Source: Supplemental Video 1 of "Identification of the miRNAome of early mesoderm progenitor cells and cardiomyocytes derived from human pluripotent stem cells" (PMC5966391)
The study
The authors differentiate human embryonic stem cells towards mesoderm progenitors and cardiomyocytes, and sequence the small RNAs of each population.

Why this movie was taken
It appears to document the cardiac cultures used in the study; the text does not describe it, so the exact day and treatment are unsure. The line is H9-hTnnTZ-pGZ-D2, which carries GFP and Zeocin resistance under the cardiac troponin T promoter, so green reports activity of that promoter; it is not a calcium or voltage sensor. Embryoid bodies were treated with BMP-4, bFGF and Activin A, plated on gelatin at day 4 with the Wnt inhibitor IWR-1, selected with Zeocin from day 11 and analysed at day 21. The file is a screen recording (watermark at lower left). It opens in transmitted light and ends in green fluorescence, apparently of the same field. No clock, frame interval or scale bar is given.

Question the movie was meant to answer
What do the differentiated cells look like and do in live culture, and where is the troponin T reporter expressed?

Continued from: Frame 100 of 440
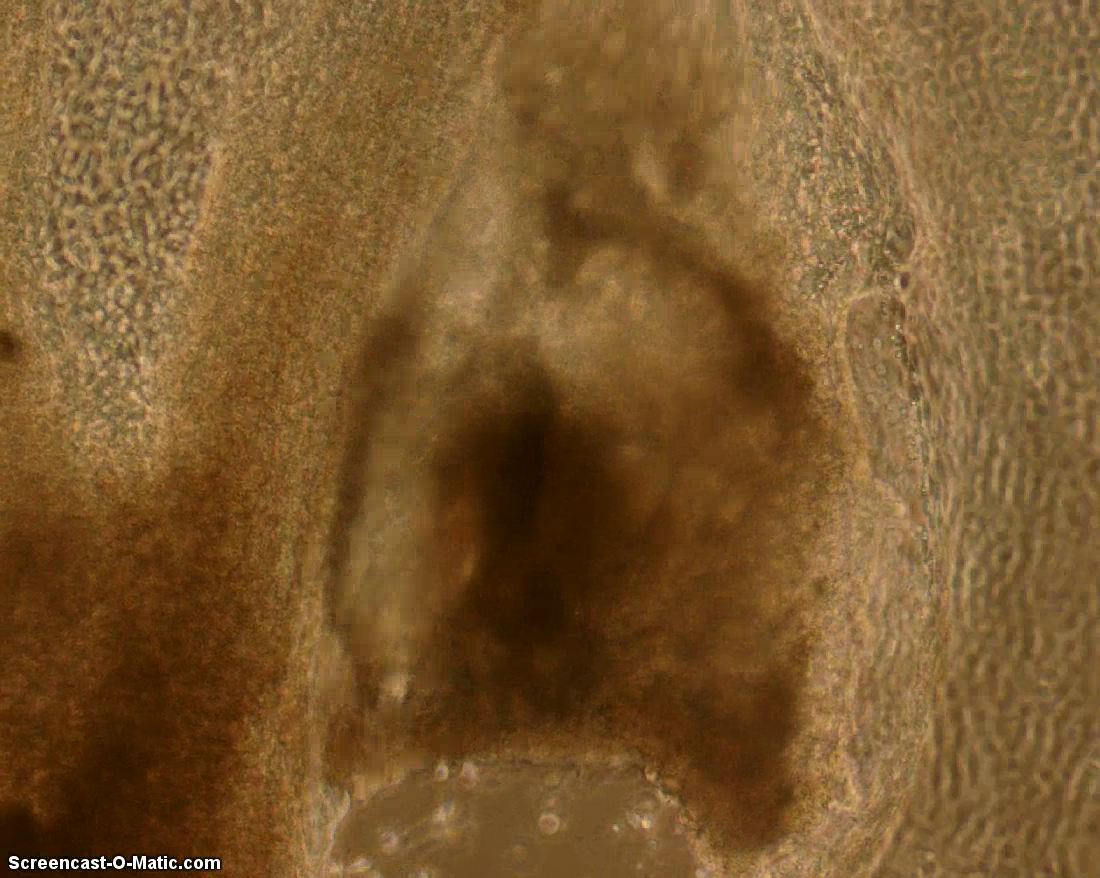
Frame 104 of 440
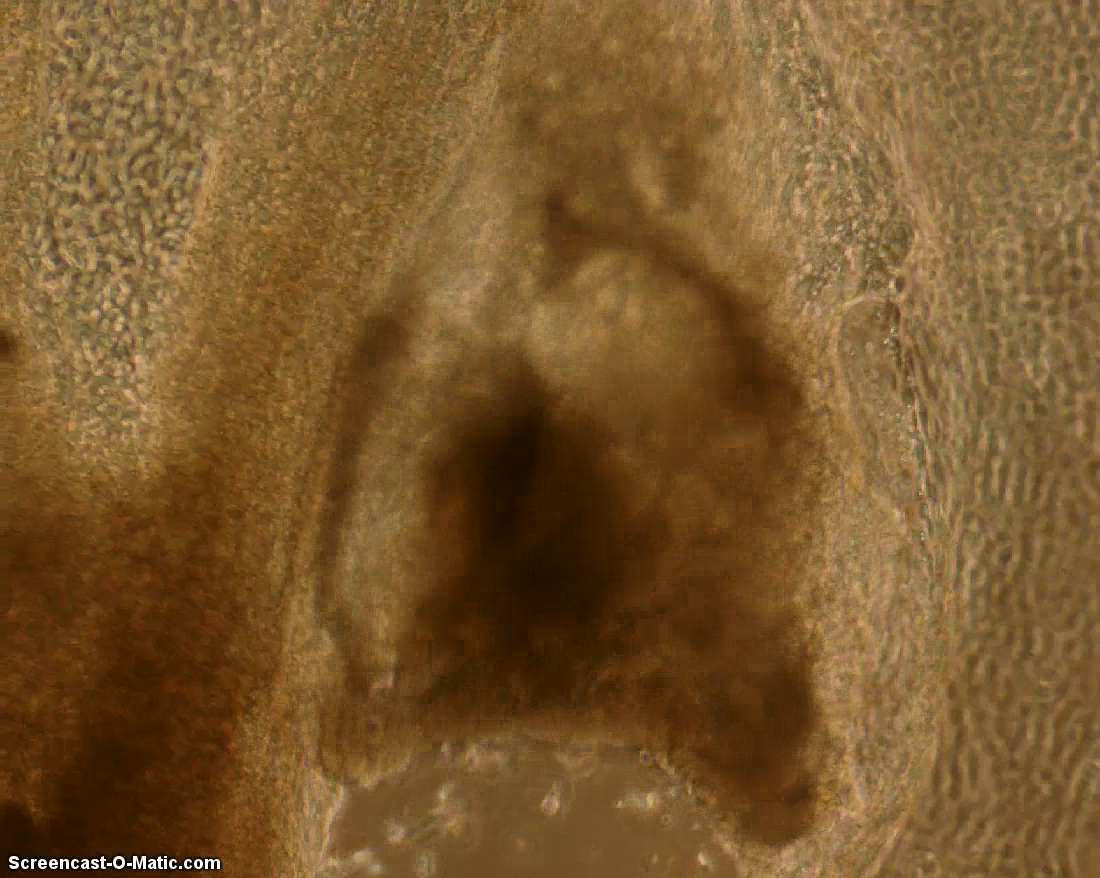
The embryoid body fires its third beat on schedule, between frames 100 and 101, so two successive intervals now agree at about 34 frames and the rhythm looks regular. A stable pacemaker within the tissue is the simplest explanation, though outside pacing cannot be excluded. Counting back one interval also puts a beat just before the movie's opening, which fits the relaxation seen by frame 7.

Within about one frame, the border with the bare patch rises while the flanking wall and opposite lobe spread apart, as in both earlier beats. The arch dips, so the mass seems to shorten from both ends. The dense core broadens and its paler seam closes, supporting deformation or tilting of the core over simple sideways transport.

Shortening deepens a little further to its greatest extent at frame 102. The tissue then recoils gradually and incompletely by frame 104, probably as calcium is cleared and cross-bridges detach. The slight motion at frame 100 was probably the stroke's start, but it appeared in several places at once and so cannot locate the pacemaker.

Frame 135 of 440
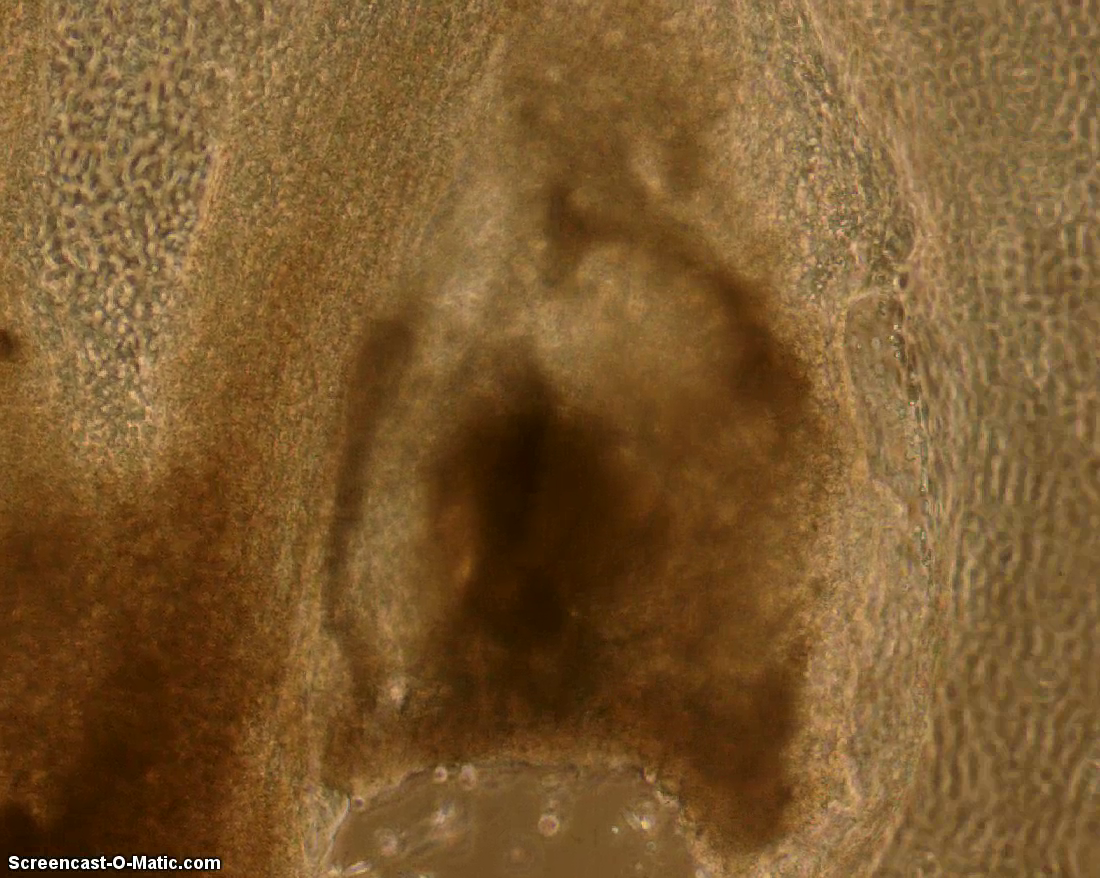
The embryoid body finishes its third relaxation and its own muscle then stays in diastole for the rest of the interval. By frame 109, about eight frames after the stroke, its border with the bare patch has dropped away from the arch, the opposite lobe has moved inward and the paler seam beside the dense core has reopened. The main muscle thus rests for roughly three quarters of each cycle.

That quiet phase probably reflects slow pacemaking. In other stem-cell-derived cardiomyocytes the inward-rectifier potassium current is almost negligible [PMC4315032], which lets small inward currents carry the membrane gradually to threshold. Such a drift would not move the tissue, because contraction needs the calcium release that follows an action potential.

The neighbouring dense tissue swings toward the embryoid body again at frames 115–118, 28 frames after the last swing and only 14 after a main beat. The lag from each main beat to the next swing keeps shortening, so two rhythms are sliding past each other rather than one driving the other.

A 34-frame cycle puts the fourth main beat at about frame 135. The tissue is barely moving there, which is within the timing uncertainty.

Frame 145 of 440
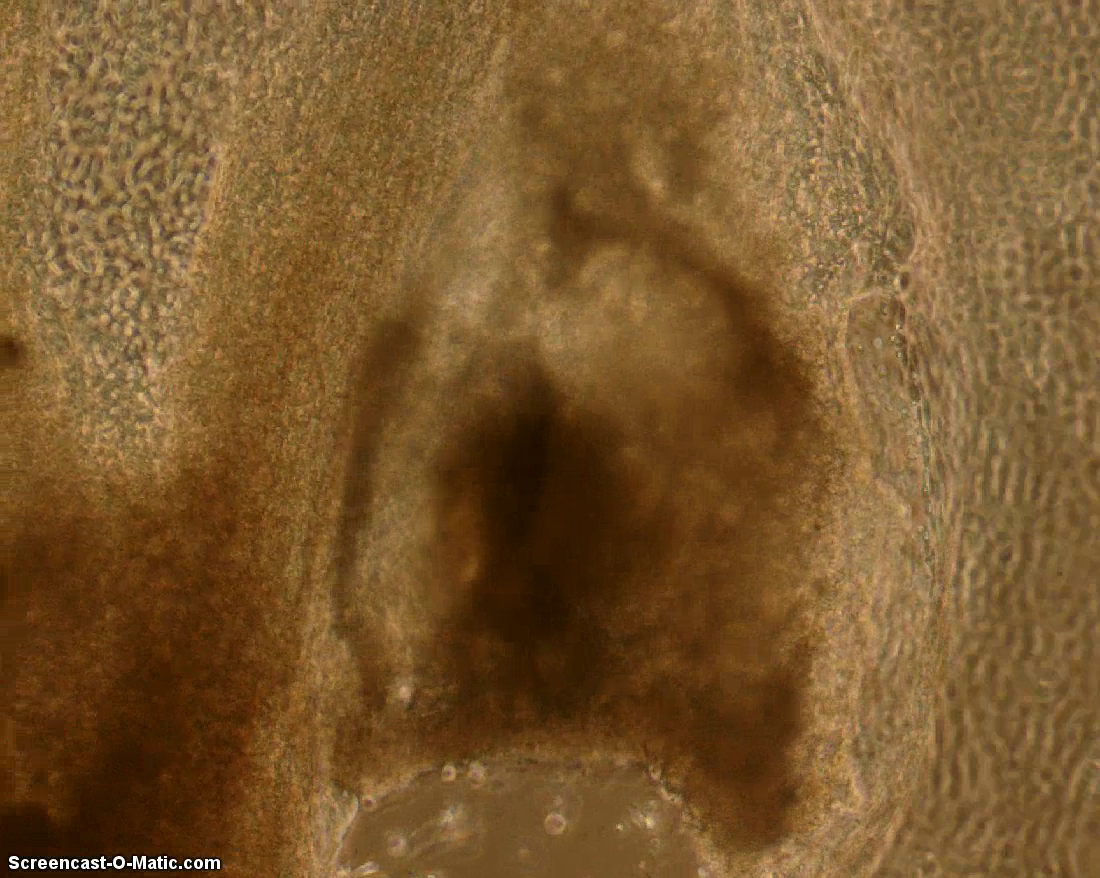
The embryoid body fires its fourth beat after frame 135 and is strongly shortened by frame 137, making a third interval of about 34–36 frames. Four evenly spaced beats favour one dominant pacemaker for this mass, probably entraining its cells through gap junctions. The stroke repeats its usual form: the border with the bare patch rises, the flanking wall and opposite lobe spread, the arch dips and the core's paler seam closes. Such repeatability fits recruitment of largely the same muscle each time.

The tissue stays shortened through frame 138, then recoils; most of the shape returns by frame 142, when the seam has reopened. Calcium clearance and cross-bridge detachment probably set this slower phase.

At frame 145 the neighbouring dense tissue fires again, 28–29 frames after its last swing: it jumps toward the embryoid body and pushes the bordering cells and flanking wall with it, while the sheet beyond stays fixed. The swing now falls only eight or nine frames after the main beat, against about 14 in the previous cycle, further evidence that a second, faster pacemaker drives it.

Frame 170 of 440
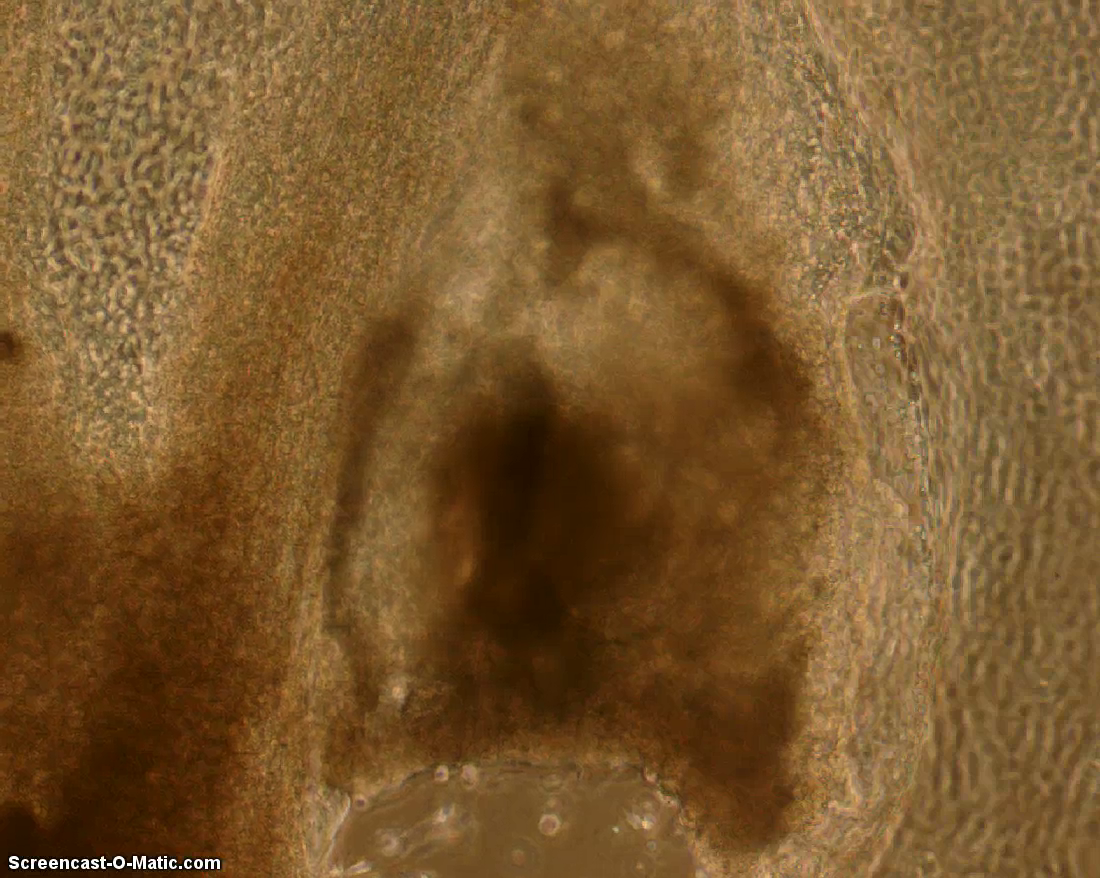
The embryoid body rests in diastole while the neighbouring dense tissue relaxes from its own twitch. By frame 149 that tissue has fallen back from its swing at frame 145, and the bordering cells, flanking wall and rounded cells in the bare patch, which it had pushed, settle back with it. The return takes about four frames after a rise of one, the same fast-then-slow shape as the main beat, so this is probably muscle clearing calcium rather than passive recoil of stretched matrix.

The embryoid body then stays in register through frame 170, with the core's seam open and the border low. The neighbouring tissue makes only very small shifts at about frames 156–158 and 161, far weaker than a swing and too small to assign to particular cells.

Two tissues that touch and push on each other yet keep different intervals are probably separated electrically, for example by bordering cells that carry force but conduct poorly. The 34-frame cycle predicts the fifth main beat around frames 170–171, and the 28-frame one puts the next swing at about frame 173, so the two should nearly coincide.

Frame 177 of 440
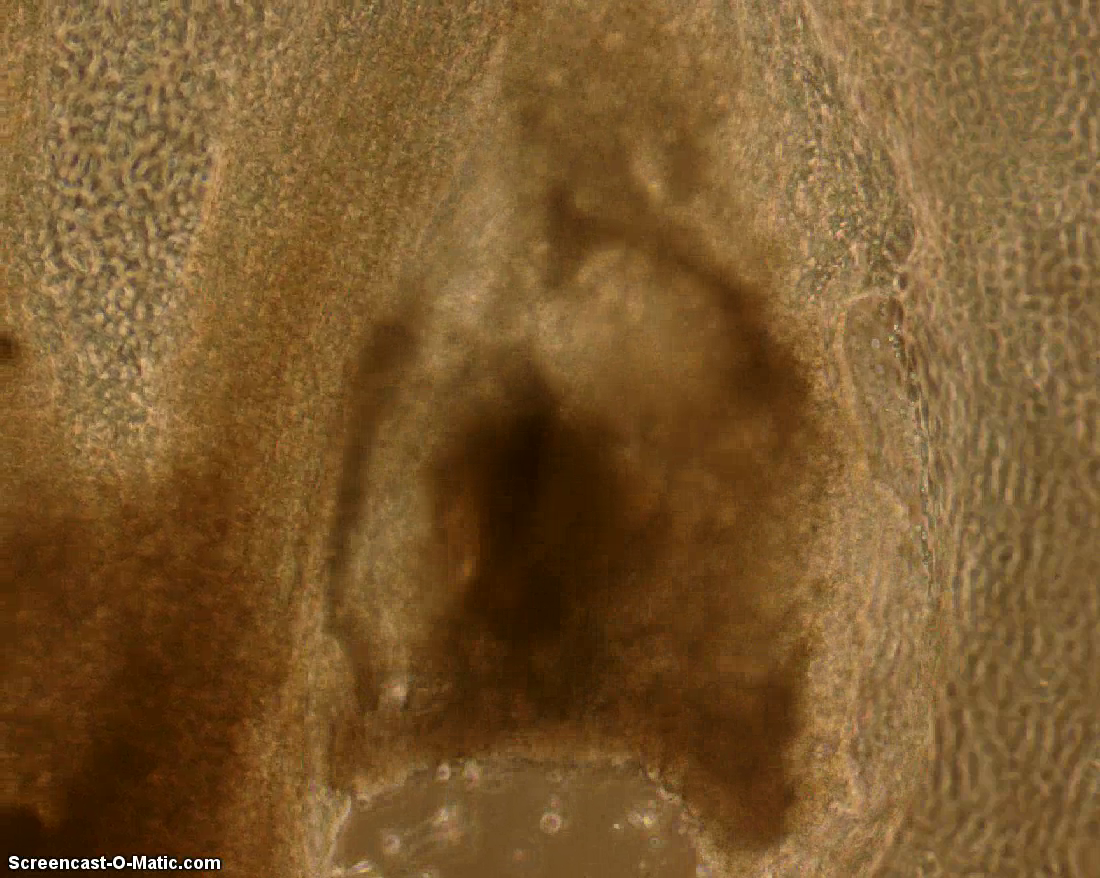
The embryoid body fires its fifth beat between frames 170 and 171, on schedule, so four intervals now fall within about 33–36 frames with no trend toward faster or slower firing. That is the steadiness expected when one pacemaker region reaches threshold first and coupled cells follow, though external pacing remains possible.

The stroke repeats the earlier pattern: the border with the bare patch rises, the flanking wall swings outward and the core's seam closes, with the greatest deformation around frame 172. The core also looks more opaque at the peak. Muscle keeps nearly constant volume, so tissue shortening in the plane may be thickening along the light path, although tilting could stack cells similarly.

Part of the shape has returned by frame 173 and nearly all by 177. The picture hardly changes from 173 to 176, probably because the recording stalled, so no pause in relaxation should be read from it. The neighbouring dense tissue is already back at its resting position at 173, while the flanking wall is not. It is usually later, which fits its own swing, due about now, adding to the recoil.

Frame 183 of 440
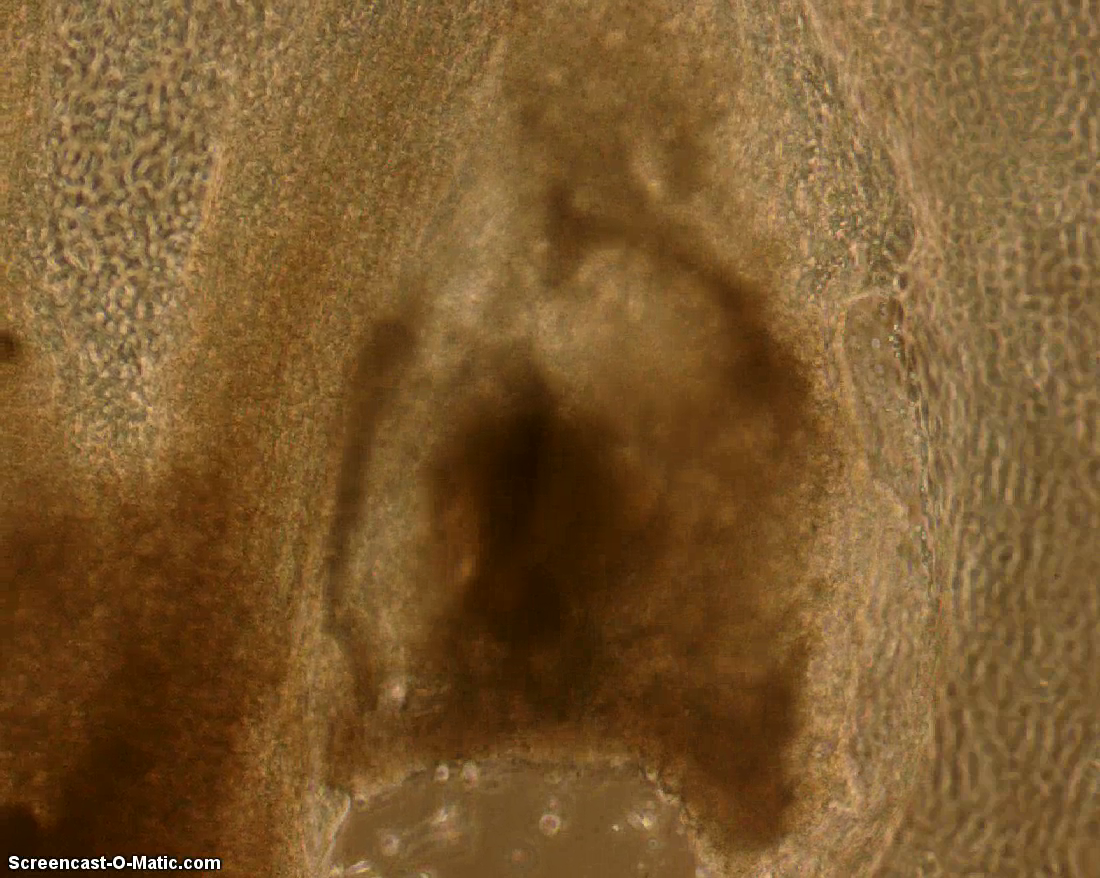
The embryoid body settles through the last part of its fifth relaxation and enters diastole, with no new stroke. The core's seam and the border with the bare patch are already close to their resting positions. The remaining movement is a very small shift of the lower mass, flanking wall and rounded cells toward the neighbouring dense tissue, which moves the same way, while the sheet on the opposite flank stays fixed.

The direction matches the way all these structures fall back after the neighbouring tissue's swings, as at frames 145–149. A swing was due at about frame 173, so this is probably the tail of one that overlapped the fifth beat, with the embryoid body's own slow recoil added. Calcium is probably low in most cells of both masses by now. The shift is too small, and the overlap too close, to separate the two contributions.

If the same pacemakers keep control, the neighbouring tissue should swing again at about frame 201 and the sixth main beat should come around frames 204–206.

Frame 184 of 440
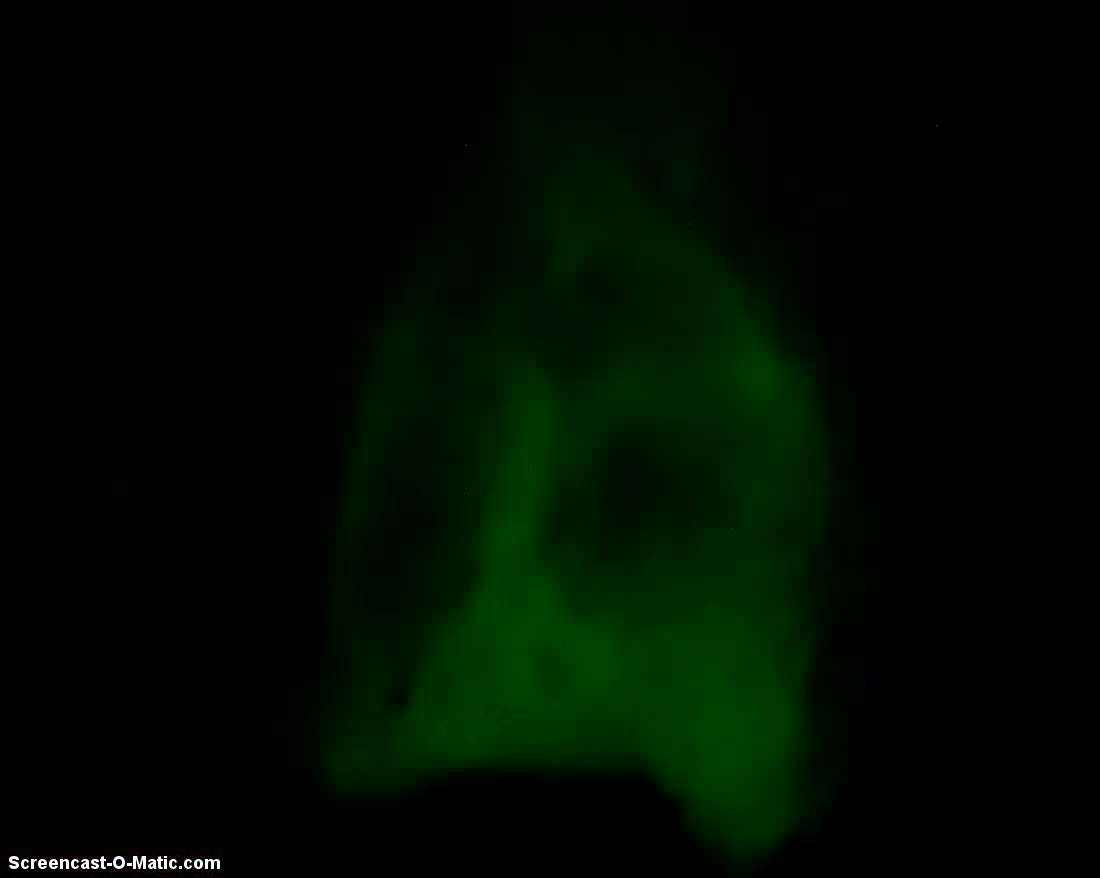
The embryoid body that beats is also the tissue expressing the troponin T reporter. The recording has switched from transmitted light to fluorescence of the same field, and GFP fills the lower mass, the opposite lobe, a strip through the dense core and, more faintly, the arch, neck and flanking wall. The sheet and bare patch are dark. Cardiomyocytes are therefore probably spread through the moving structure, and my frame 7 search for muscle in or beyond the neighbouring tissue meets a puzzle there.

The neighbouring dense tissue, which swings on its own 28-frame rhythm, shows no detectable GFP. Its movement may be driven by muscle outside the field, by cardiomyocytes with a silenced or very weak reporter, or by cells hidden in the dense tissue; faint signal may also be lost in the recording's dark levels.

A dim zone beside the core may be a cavity or non-cardiac cells, but widefield blur and thickness also shape brightness. GFP is long-lived, so it records accumulated promoter activity, not calcium. The cut is of unknown length, so predictions of the next beats no longer hold.

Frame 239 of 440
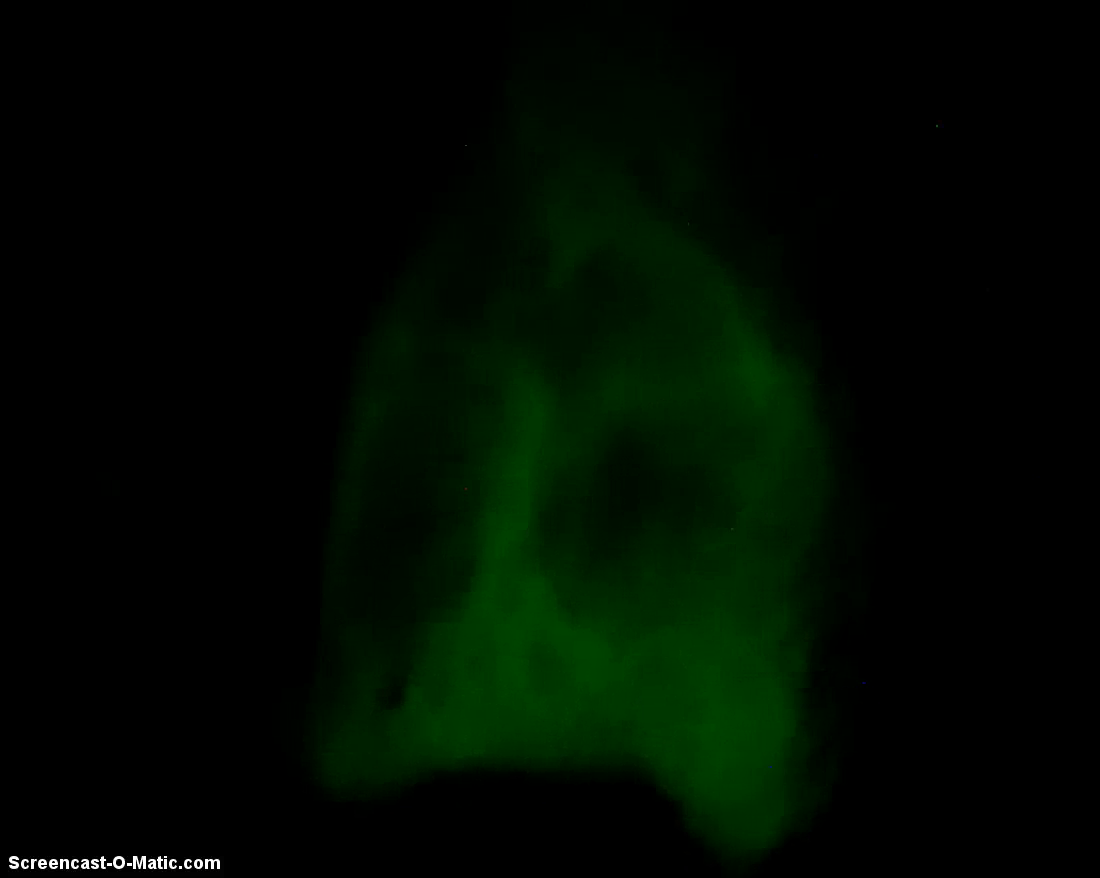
The GFP-bearing tissue itself contracts, directly linking troponin T promoter activity to the moving muscle. It beats twice in this interval, shortening from frame 191 with its peak at 193–194, and again from frame 222 to 227. Each time the border with the bare patch rises toward the arch, the bright strip through the core broadens and the dim zone beside it shrinks in outline by roughly 30–40%; each time the shape is mostly restored within about eight frames. Shortening cardiomyocytes around the dim zone probably squeeze it, whether it is a cavity or soft non-cardiac tissue, although tilting would also change its outline.

The interval of 31 frames is close to the transmitted-light rhythm. The second rhythm persists too: the mass is pushed sideways from the flank of the neighbouring dark tissue at frames 184–186, 208–211 and 232–234, about 24–25 frames apart. Both cycles are somewhat shorter than before, so playback speed may differ, or both pacemakers may have sped up.

Overall brightness changes little with each beat, as expected of accumulated GFP, and fades about 5% across the interval, probably by photobleaching.

